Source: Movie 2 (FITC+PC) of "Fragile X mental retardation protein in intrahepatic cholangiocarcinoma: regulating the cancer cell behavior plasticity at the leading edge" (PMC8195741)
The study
The authors examine FMRP, the protein functionally absent in Fragile X syndrome, in intrahepatic bile duct cancer. They use patient tissue and cultured cancer cell lines, and ask where the protein sits in cells and whether it has a role in migration and invasion.

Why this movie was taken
To follow FMRP in living cells over time. HuCCT cells, a human intrahepatic cholangiocarcinoma line, were transiently transfected with a vector expressing human FMRP (isoform 7) fused to eGFP, plated in fibronectin-coated chambers, and imaged in an epifluorescence microscope from 24 h after transfection. Green (FITC channel) is FMRP-GFP; grey is phase contrast, which shows all cells, whether or not they express the fusion protein. Single panel, the two channels overlaid. One image every 10 min for 12 h, played at 4 frames per second; original magnification 20×. No clock or scale bar is visible in the first and last frames. A separate movie shows control cells expressing eGFP alone.

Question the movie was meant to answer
Where is FMRP-GFP within living HuCCT cells, and does its distribution change over time?

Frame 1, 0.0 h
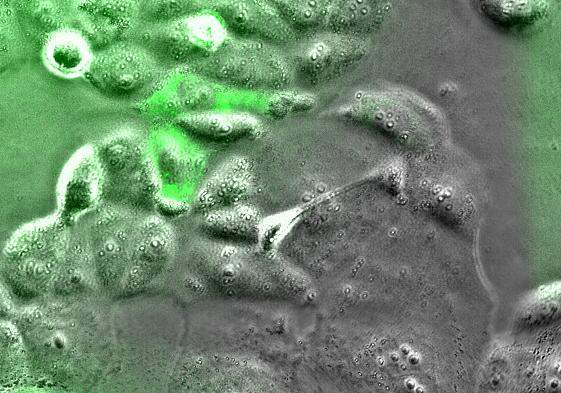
HuCCT cells are bile duct carcinoma cells that keep some epithelial character: here they sit in cohesive islands on fibronectin, with broad, flat cells spreading into open substrate at the margin. FMRP binds selected mRNAs and associates with ribosomes, often repressing translation. In other cells it is mostly cytoplasmic, although it carries nuclear import and export signals (PMC11047961). It can travel in RNA granules to neurites, and in liver cancer cells it helps place an mRNA in protrusions (PMC8110961). The experiment asks whether the tagged protein stays dispersed or gathers in particular parts of moving tumour cells.

One day after transfection, only a few cells express clear FMRP-GFP, as expected from transient plasmid uptake; the broad haze extends over cell-free areas, so it is background. Two neighbouring expressers hold the fusion protein in their cytoplasm, around a dimmer nucleus. One extends FMRP-GFP along an elongated arm between its neighbours, brightest just ahead of the nucleus and weak at the granular tip. The other carries a very bright, compact body against one side of its nucleus, so its pattern is not thickness alone. A broad cell at the open margin shows only a faint perinuclear ring and is probably a weak expresser. Another bright cell is compact and refractile, perhaps rounded for division, poorly attached or stressed by overexpression; one frame cannot distinguish these.

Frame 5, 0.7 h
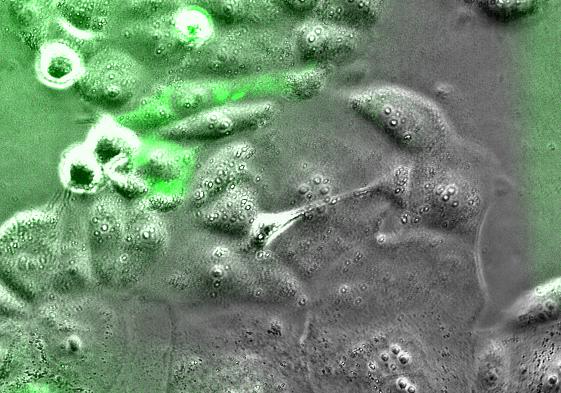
Over these 40 minutes the cells at the island's margin rearrange while FMRP-GFP stays largely cytoplasmic. The elongated expresser narrows its broad end and draws itself out between its neighbours, with fusion protein on both sides of a rounded, dimmer zone that now looks more convincingly like the nucleus. In its arm, the fairly even FMRP-GFP signal breaks into a few bright patches just beyond the nucleus from about 0.5 h. These may be locally thicker cytoplasm in a narrowing process, or FMRP gathering into large assemblies; they look too large to be single RNA granules. The second expresser becomes squatter but stays brightest along the same basal-looking edge of the island.

Beside it, two cells without obvious FMRP-GFP round up. One changes abruptly between 0.3 and 0.5 h, and the other, already teardrop-shaped, leaves thin retraction fibres still anchored to the substrate. Mitotic entry or contractile detachment could explain this. The compact expresser remains round and undivided.

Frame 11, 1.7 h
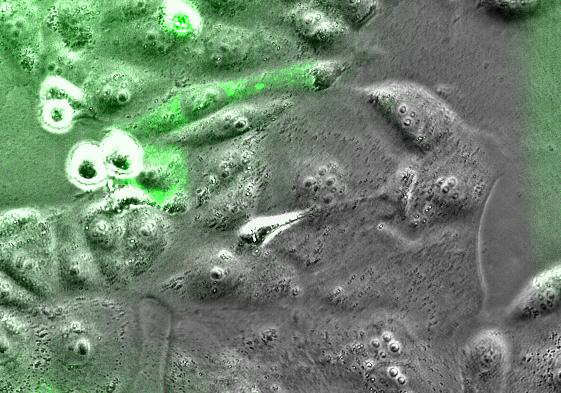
The elongated FMRP-GFP expresser is now moving as well as stretching: its nucleus and leading end shift toward the open substrate, and FMRP-GFP advances into the arm with them. Two or so bright patches persist ahead of the nucleus, making brief flicker unlikely. They could still be thick cytoplasm or overexpression-driven assemblies. The granular tip remains poor in fusion protein, so this cell shows no enrichment at its very front. The second expresser keeps FMRP-GFP around its dim nuclear region and along the same island-facing edge.

Among cells without obvious expression, one stays round until 1.0 h, blebs violently at 1.2 h, then resolves into two smaller bodies by 1.5 h. One stays round while the other becomes angular. Cytokinesis is the likeliest reading, since cortical tension often drives blebbing then, but apoptotic fragmentation is possible. The neighbouring pair rounds further without dividing. The compact expresser is still round after 1.7 h, making an ordinary mitosis less likely than poor attachment or stress.

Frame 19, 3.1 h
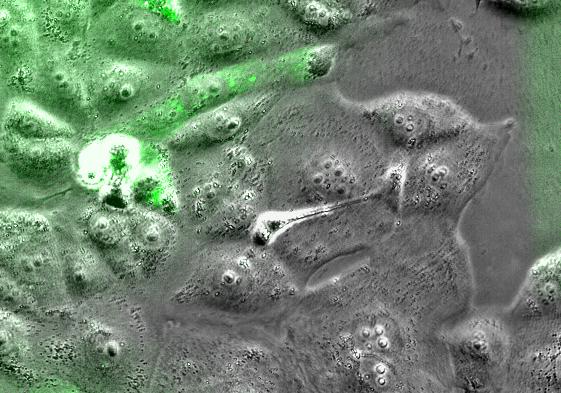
The two bodies that emerged from the blebbing cell both flatten and spread side by side by 2.2 h, so that event was cytokinesis, not apoptotic fragmentation. The neighbouring round pair now follows: after staying round until 2.4 h, both cells bleb and distort abruptly at 2.6 h, then form a refractile clump. Near-synchronous division is plausible, but separate daughters cannot yet be counted, so death remains possible.

The compact FMRP-GFP expresser flattens from about 1.9 h and shows a dim nucleus with a bright cytoplasmic body beside it, then shifts toward the edge of the field. It is evidently viable, so its rounding was reversible, and no second daughter is visible.

The elongated expresser stops advancing and its tip becomes blunter. Its two compact patches still sit ahead of the nucleus, and mottled FMRP-GFP fills the widened cytoplasm just behind the granular tip, which itself stays poor. Redistribution toward the front or uneven thickness could explain this. The second expresser becomes polarised: its compact body stays against one side of the nucleus, while a lamella full of small FMRP-GFP granules spreads from the other side, beneath or beside the clump. The granules there are too many and too discrete to be thickness alone.

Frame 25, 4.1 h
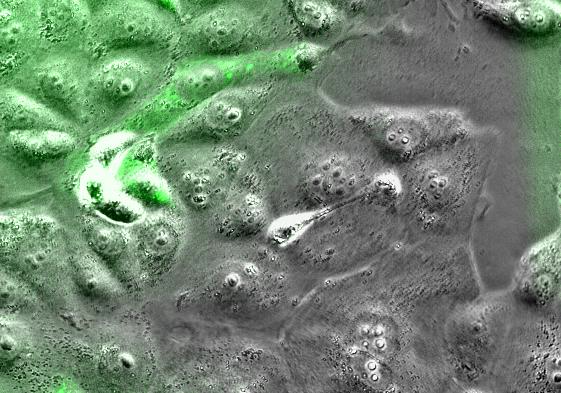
The refractile clump resolves into smooth, elongated bodies lying side by side. Clefts deepen between them from 3.4 h, and by 4.1 h at least three can be told apart where two round cells had been. At least one of the pair has therefore probably divided rather than died; overlap and the bright phase halo hide whether there is a fourth. The adjoining FMRP-GFP expresser keeps its compact body at the same side of the nucleus and spreads its granule-rich lamella farther, under or around the clump. Fluorescence there is real fusion protein from this cell, not halo.

The elongated expresser stays stalled and its tip draws back slightly. FMRP-GFP persists on both sides of the dim nucleus, as small patches ahead of it and just behind the granular tip, with a broader patch in the rear. It therefore shows no progressive one-way shift toward the front.

Among non-expressers, neighbouring sheets close the oval gap between them by about 3.4 h, probably by lamellar spreading. The dumbbell-shaped cell shortens as its far end swells into a refractile bulb, suggesting contraction or transfer of cytoplasm toward that end.

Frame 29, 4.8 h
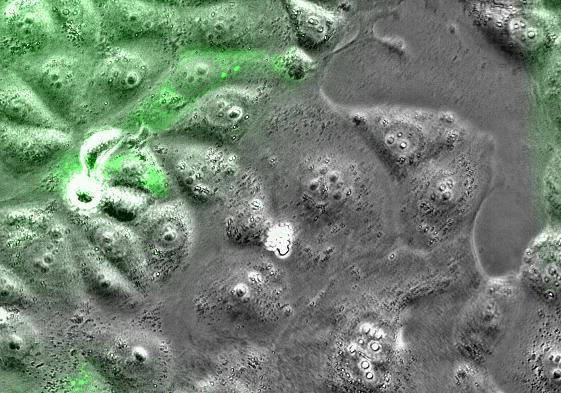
The dumbbell-shaped cell without obvious FMRP-GFP loses its hold at one end: by 4.3 h its tether and smaller bulb have gone, and a refractile, lobed mass remains at the larger end. Such fast recoil suggests that actomyosin tension pulled the smaller end free. The mass stays blebbed to 4.8 h without respreading, so apoptosis is plausible, though blebbing preceded successful division in an earlier cell.

In the refractile group, one body rounds up from about 4.3 h while the others lengthen or flatten, leaving three separate cells. The adjoining FMRP-GFP expresser stretches between two ends: a lamella packed with small granules on one side of its nucleus, and the bright compact body on the other. Since the body stays bright while the cell flattens, it is a real concentration of fusion protein.

The elongated expresser rounds and retracts its tip further. Diffuse FMRP-GFP still fills the arm, and the two compact patches ahead of the nucleus persist, stand out more sharply and draw together as the arm shortens. This favours stable assemblies over thick cytoplasm, but whether they are RNA granules or overexpression aggregates is unknown.

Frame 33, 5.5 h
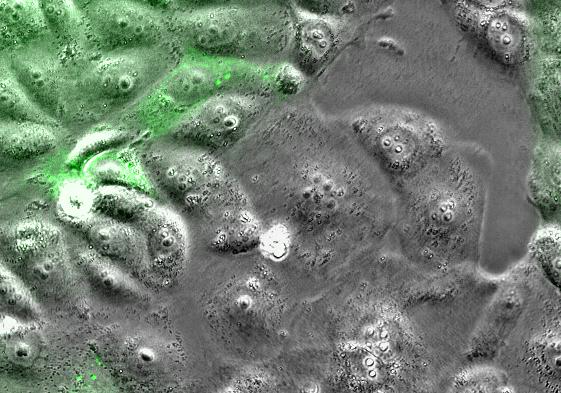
FMRP-GFP assemblies persist while the cells carrying them barely advance. In the elongated expresser, the two compact patches ahead of the nucleus come still closer together as the arm shortens, the nearer one staying at a constant distance from the nucleus. A smaller spot remains just behind the blunt tip. Patches that hold their place this long fit condensed or anchored assemblies better than cargo being carried steadily forward. Another flat expresser, entering from the opposite field edge to the one where the compact cell left, resolves its fusion protein into two or three large puncta too. Assembly is therefore not peculiar to one cell, though overexpression could drive it in all of them.

The second expresser continues to flatten and shift. Its compact body moves with the nucleus, from its edge-facing side to the side opposite the granular lamella, and does not disperse. This supports true condensation there, independent of cell thickness.

The bright, lobed mass left by the dumbbell-shaped cell still has not respread, making death more likely. The adjacent round body also remains round, so its fate is open.

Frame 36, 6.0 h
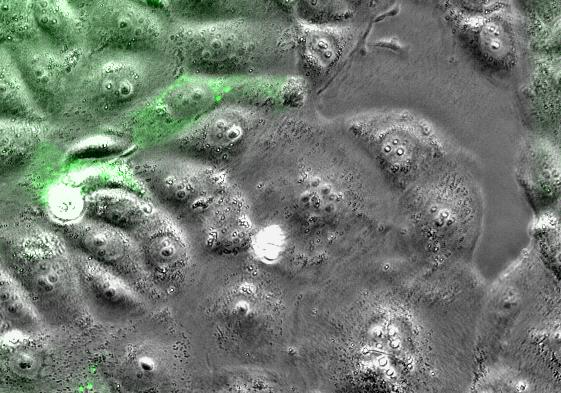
FMRP-GFP remains cytoplasmic while the elongated expresser loosens its contracted shape. Its nucleus now stands out as a dim oval with visible nucleoli, supporting exclusion of most fusion protein at steady state; this does not rule out shuttling. The two compact patches stay beside the nuclear margin throughout, so they are probably anchored there or too large to diffuse freely. At the front, the refractile knob flattens by 6.0 h, and mottled FMRP-GFP fills the arm up to a blunt end just behind it. No build-up at the very front needs to be invoked.

In the punctate expresser near the field edge, the puncta shift relative to one another and lie closer together, so they are not rigidly fixed.

The second expresser is squeezed into a narrow arch among its neighbours. Its compact body lies within the arch, the dim nucleus next to it, and the granular lamella on the far side, so one polarised cell spans the whole length and the arch signal is not merely phase halo. The round body beside it stays round. The lobed mass becomes smoother but still does not respread, so death remains likely but unproven.

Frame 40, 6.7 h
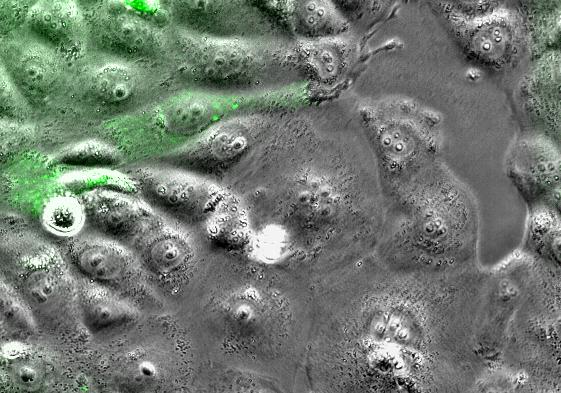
The elongated expresser resumes spreading: its blunt knob flattens by 6.3 h and becomes a thin, granular tip reaching past its neighbour by 6.7 h. Diffuse FMRP-GFP follows along the arm but thins before the very front, which still fits cytoplasm filling a growing process better than selective delivery to the edge. Its two assemblies move apart, to nearly twice their separation at 6.0 h: one stays beside the nucleus while the other is carried farther along the arm. Stretching of the cytoplasm between them explains this most simply, although short-range transport is possible.

In the second expresser, the bright patch within the arch is the same compact body, still pressed against the nucleus. The broad, granular signal beyond is this cell's own flat lamella. The round body beside it develops a dark, granular interior and widens slightly. It may be flattening or swelling, but it shows no division.

The punctate expresser slips out across the field edge and its puncta go with it, so their loss is departure rather than disassembly.

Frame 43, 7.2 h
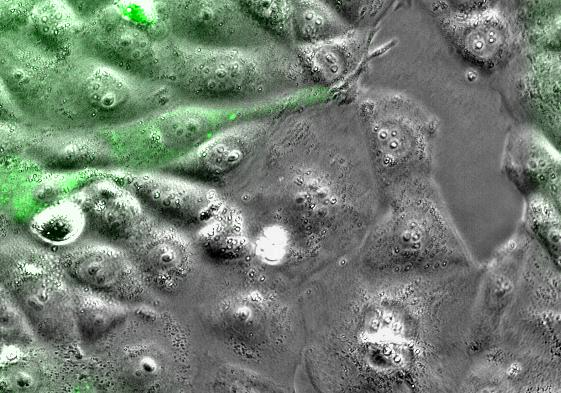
The elongated FMRP-GFP expresser stretches its arm farther toward open substrate while its nucleus lags, so the arm lengthens and thins. Diffuse FMRP-GFP advances with it but still stops just behind the granular tip, as cytoplasm filling a process would. Its nucleus shifts sideways with its neighbours, and the assembly at its margin moves with it; the second lies slightly farther up the arm. Coupling to perinuclear organelles or cytoskeleton is a plausible guess, since neither assembly follows the tip.

The second expresser's arch flattens mainly by 7.0 h, losing its phase halo. FMRP-GFP remains there and now runs almost continuously into the bright lamella, supporting one cell and a genuine cytoplasmic signal. The adjacent round body widens into a lopsided dome without dividing; it may be reattaching.

Among non-expressers, a broad cell beside the gap retracts its lamella, turning its convex edge straight to slightly concave while a far corner stays attached, which suggests contractile tension between adhesions. The refractile mass still does not respread.

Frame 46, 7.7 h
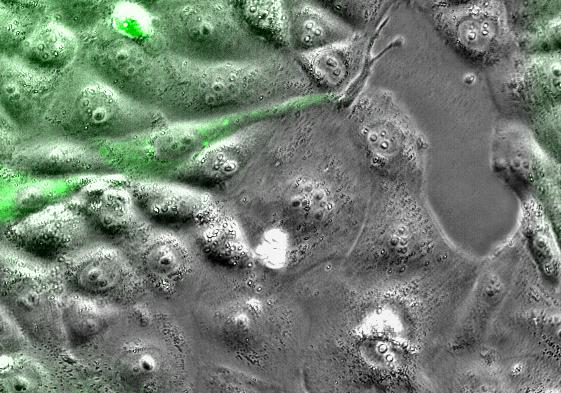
The long-rounded cell beside the second expresser reattaches: its refractile dome grows a point by 7.4 h, then flattens into a granular, elongated body by 7.7 h. It was alive, and it has respread without visibly dividing. As it spreads, the second expresser draws toward the field edge, its compact body still bright beside the dim nucleus and its granular lamella partly out of view.

The elongated expresser's arm narrows and its granular tip gains little ground, while its nucleus shifts back and sideways with the neighbouring sheet. Both assemblies move with the nucleus, which strengthens the case for perinuclear coupling. Diffuse FMRP-GFP drops sharply at the base of the branched, fibre-like processes at the tip. Only a very faint signal, a few per cent of that in the arm, seems to follow one of them, too weak to tell fusion protein from autofluorescence.

Another compact, refractile expresser comes further into view with intense FMRP-GFP. It enters where the earlier compact cell left, so it is probably the same cell, rounded again. Around the gap, the pointed corner rounds into a smooth concave margin, as expected if lamellae fill the corner while contractile tension spans the edge. The bright mass still does not respread.

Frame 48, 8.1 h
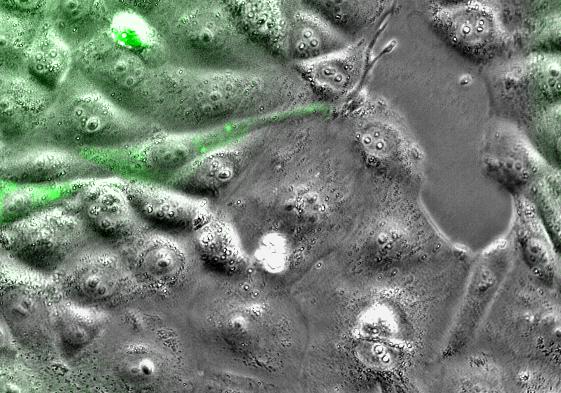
The elongated FMRP-GFP expresser lengthens backward: its nucleus shifts away from the open substrate with the neighbouring sheet, and its rear cytoplasm draws into a longer taper between cells. The front hardly advances, so the arm is probably being stretched between a held front and a moving sheet. The assembly by the nucleus follows it back, but the distal one stays nearly in place within the arm. That revises my last note: only the near assembly now looks coupled to the nucleus. The distal one may be anchored or carried by the stretching cytoplasm. Beyond the arm, FMRP-GFP falls to a faint trace along the base of the thin branched processes and no signal is clear at their ends. The processes become knobbed, with a lumpy base, suggesting partial retraction.

The second expresser keeps its compact bright body beside the dim nucleus, and the compact expresser stays rounded.

At the gap, a narrow non-expresser sharpens into a thick-sided column beneath small refractile folds, probably ruffling as it contracts. The gap barely closes.

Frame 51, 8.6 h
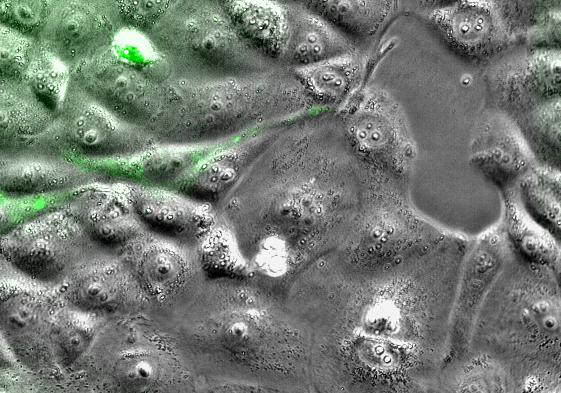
The sheet holding the elongated expresser keeps sliding away from the open substrate, and the cell's FMRP-GFP thins into an interrupted thread. Its nucleus shifts slightly back and sideways while the tip region stays nearly in place, so the arm is probably still being stretched. Both assemblies persist, the near one still against the nucleus and the distal one sliding a little toward the front, so the distance between them grows by about a third. A patch gathers at the arm's far end, just behind the tip. It may be retained cytoplasm. The branched processes beyond now carry a faint but continuous trace from that patch, which suggests they belong to this cell and contain little fusion protein.

In the second expresser, the compact body beside the nucleus stays bright as the surrounding cytoplasm thins, so it stands out as a spot. That favours a condensed assembly over crowding, though overexpression could cause it.

Around the gap, a thin lamellar edge spans its formerly open end by 8.4 h, and a cell on the far side pushes a rounded lamella inward. The opposite margin withdraws, so net closure is small.

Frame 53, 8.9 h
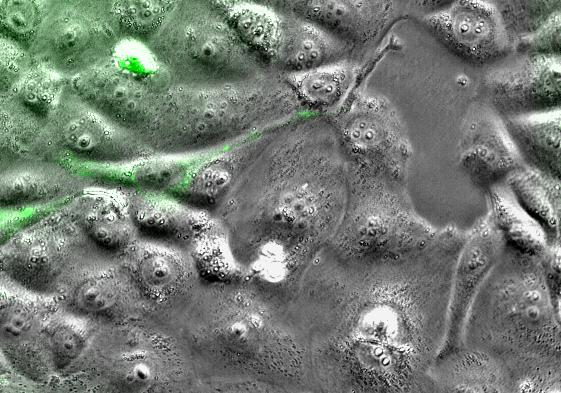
The sheet keeps sliding away from the open substrate, and now the elongated expresser's FMRP-GFP-containing front goes with it. The nucleus, the distal assembly and the patch at the arm's end all shift back by similar amounts, so the arm is now being carried more than stretched; the near assembly stays at the nuclear margin. The branched process instead straightens and reaches slightly farther into the gap. A faint FMRP-GFP trace still joins it to the arm's end patch, far weaker than the arm, so the process is probably this cell's and shows no delivery to the very front.

In the second expresser, the compact body stays condensed while the cytoplasm around it narrows into a wedge. It moves toward the field edge with the cell, so the concentration is not a passing effect of thickness.

A refractile, pointed non-expresser flattens between 8.7 and 8.9 h, probably as its contraction relaxes. At the gap, the far-side cell pushes inward and the lower margin roughens into small protrusions, so closure gains slightly despite withdrawal opposite. The compact expresser remains round.

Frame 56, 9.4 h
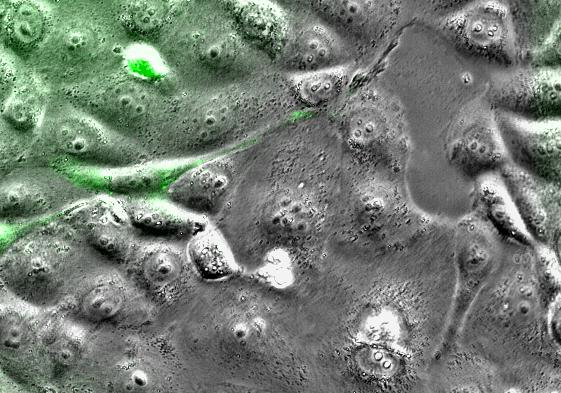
The elongated expresser draws its cytoplasm into a thicker body and thinner arm, but its FMRP-GFP assemblies persist. The distal one slides back along the arm with the cell body and leaves a smooth thread in front of it, while the near one stays at the nuclear margin inside a brighter wedge of cytoplasm. Their survival through this change of shape supports stable assemblies. The patch at the arm's end remains. Beyond it, the process loses its fork between 9.3 and 9.4 h, becoming a frayed strand along the gap margin. Small FMRP-GFP specks now appear at the strand's base, continuous with the end patch, so the strand very probably belongs to this cell.

The second expresser's compact body moves to the field edge. The compact expresser sharpens at its ends but does not spread.

Around the gap, the lower margin smooths and advances, and the far-side cell broadens its lamella inward. Its neighbour shortens into a refractile spindle, probably contracting. Beside the unspread mass, a tethered granular non-expresser rounds up by 9.3 h; contraction or mitotic entry is possible.

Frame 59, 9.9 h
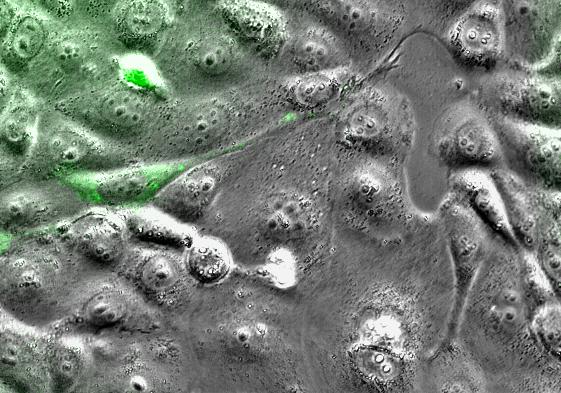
The elongated expresser flattens its body again, and FMRP-GFP spreads through wider cytoplasm on both sides of the nucleus. By 9.8 h its phase halo has weakened, leaving the nucleus as a dim oval with nucleoli. The nucleus holds roughly a quarter of the signal of the nearby cytoplasm, so exclusion of most fusion protein is clearer than before. The spot at the base of the arm is the distal assembly, now carried back to where the arm meets the body, and the patch beside the nucleus is the near one; they lie closer together again as the cell body recovers its shape. The arm thins to a thread, and its end patch condenses to a spot while moving back with the sheet. A cluster of specks now lies at the base of the frayed strand, joined to the end patch by a fine line. The strand therefore belongs to this cell, with little FMRP in its outer part.

The second expresser's body leaves the field. The compact expresser still does not spread.

The tethered non-expresser becomes almost spherical, keeping its link to the unspread mass; mitotic entry remains possible. The gap narrows markedly as the far-side cell extends its lamella inward.

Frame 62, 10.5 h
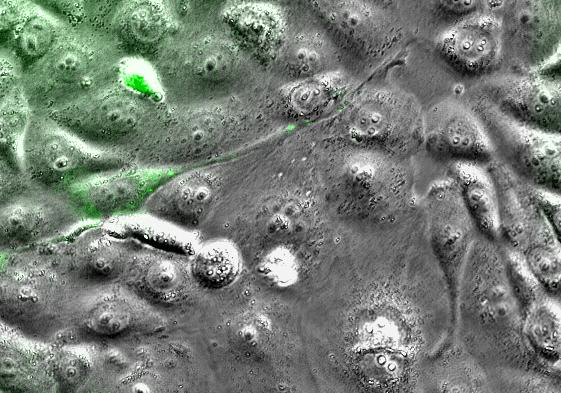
The cells facing the gap bridge it: the far-side cell's lamella meets the opposite margin by 10.3 h, splitting the opening into two pockets, and the smaller one shrinks further by 10.5 h. Contact followed by sealing fits lamellar spreading better than a contracting cable around the whole rim.

The elongated expresser stays flat, with FMRP-GFP surrounding a clear, dim nucleus. Its spots at the arm's base and beside the nucleus persist in every frame, so these are not flicker, though their nature is unresolved. Beyond the arm's end patch, faint specks now follow the strand farther toward the gap. This strengthens the link to this cell: some FMRP-GFP probably does enter the distal process, but without enrichment at its tip.

The spherical non-expresser loses its tether to the unspread mass by 10.3 h and remains undivided. Beside it, the refractile elongated body lengthens into a blebbed ridge, suggesting renewed contraction or detachment. The compact expresser's pointed end forms a small bleb.

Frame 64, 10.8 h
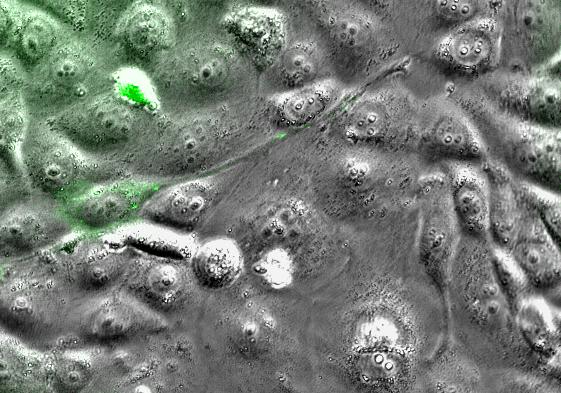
The elongated expresser is being stretched again: its nucleus moves back with the sheet faster than the arm's end patch, while the strand's tip holds its place and its fork folds into a straighter line. FMRP-GFP specks beyond the end patch now align along this strand, well short of its tip. That further supports one continuous cell whose distal process contains a little fusion protein without enrichment at the front. Near the nucleus, the two spots move with the cell body and smaller puncta appear between them. As flat cytoplasm becomes more granular, thickness alone explains the pattern less well, although RNA granules and overexpression aggregates remain indistinguishable.

The compact expresser's outline becomes scalloped by small blebs, suggesting continuing cortical stress.

Among non-expressers, lamellae fill the gap's smaller pocket and the larger one narrows. The spherical cell stays undivided about 1.5 h after rounding, making a normal mitosis less certain. A granular cell near the upper field edge contracts, leaving a thin tail.

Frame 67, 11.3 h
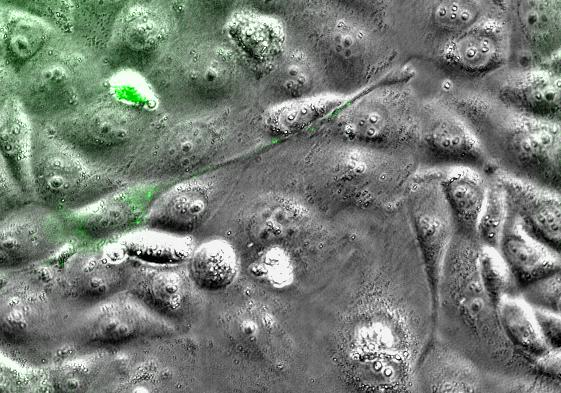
The elongated expresser thickens again, mainly by 11.1 h: a bright phase halo forms along the upper flank of its nucleus, and its rear cytoplasm looks more diffuse and faint. FMRP-GFP stays outside the nucleus and fills a smoother wedge where the arm begins. The spots at the arm base and beside the nucleus persist in every frame, although the halo partly hides them, and a third, smaller spot holds its place behind the nucleus. Assemblies that survive both flattening and thickening are hard to explain by thickness.

Along the distal strand, FMRP-GFP specks draw into a thin line. The arm's end patch slips slightly backward while the strand's tip stays in place and lacks clear signal. This supports some fusion protein in the distal process without front enrichment. The neighbouring non-expresser draws into a refractile spindle beside the specks, so squeezing could help line them up.

The compact expresser becomes rounder and keeps a terminal bleb. The spherical non-expresser remains undivided after about two hours, favouring delayed mitosis or detachment over normal division.

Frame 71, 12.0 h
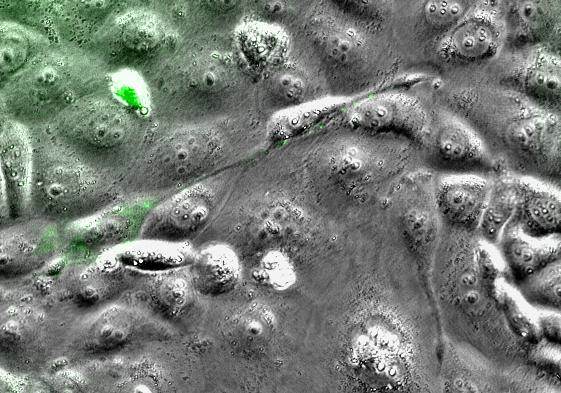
FMRP-GFP now reaches farther along the elongated expresser's distal process, as a row of discrete specks. The leading specks move toward the front; a bright one jumps forward between 11.7 and 11.8 h, and a fainter one ahead of it advances by about half a nuclear length from 11.5 h. Meanwhile the arm's end patch stays nearly in place and the strand's tip reaches forward and straightens. Stretching of the process or short-range transport could explain this, if they are the same specks; they still stop short of the tip.

Around the nucleus, the spot at the arm's base, the one at the nuclear margin and the smaller one behind the nucleus all persist, so these assemblies are stable. The rear cytoplasm separates into two diffuse pools by 11.7 h, probably as it is drawn thin beneath or between neighbours.

The spherical non-expresser becomes lopsided against the refractile body without dividing, making ordinary mitosis less likely still. The compact expresser remains unspread.

Over 12 h, FMRP-GFP stays mostly cytoplasmic, forms long-lived assemblies, redistributes with cell shape and enters a long process. In the separate control movie, eGFP alone is brightest in the nucleus and forms no comparable spots in intact spread cells, so the nuclear exclusion and the assemblies depend on FMRP.

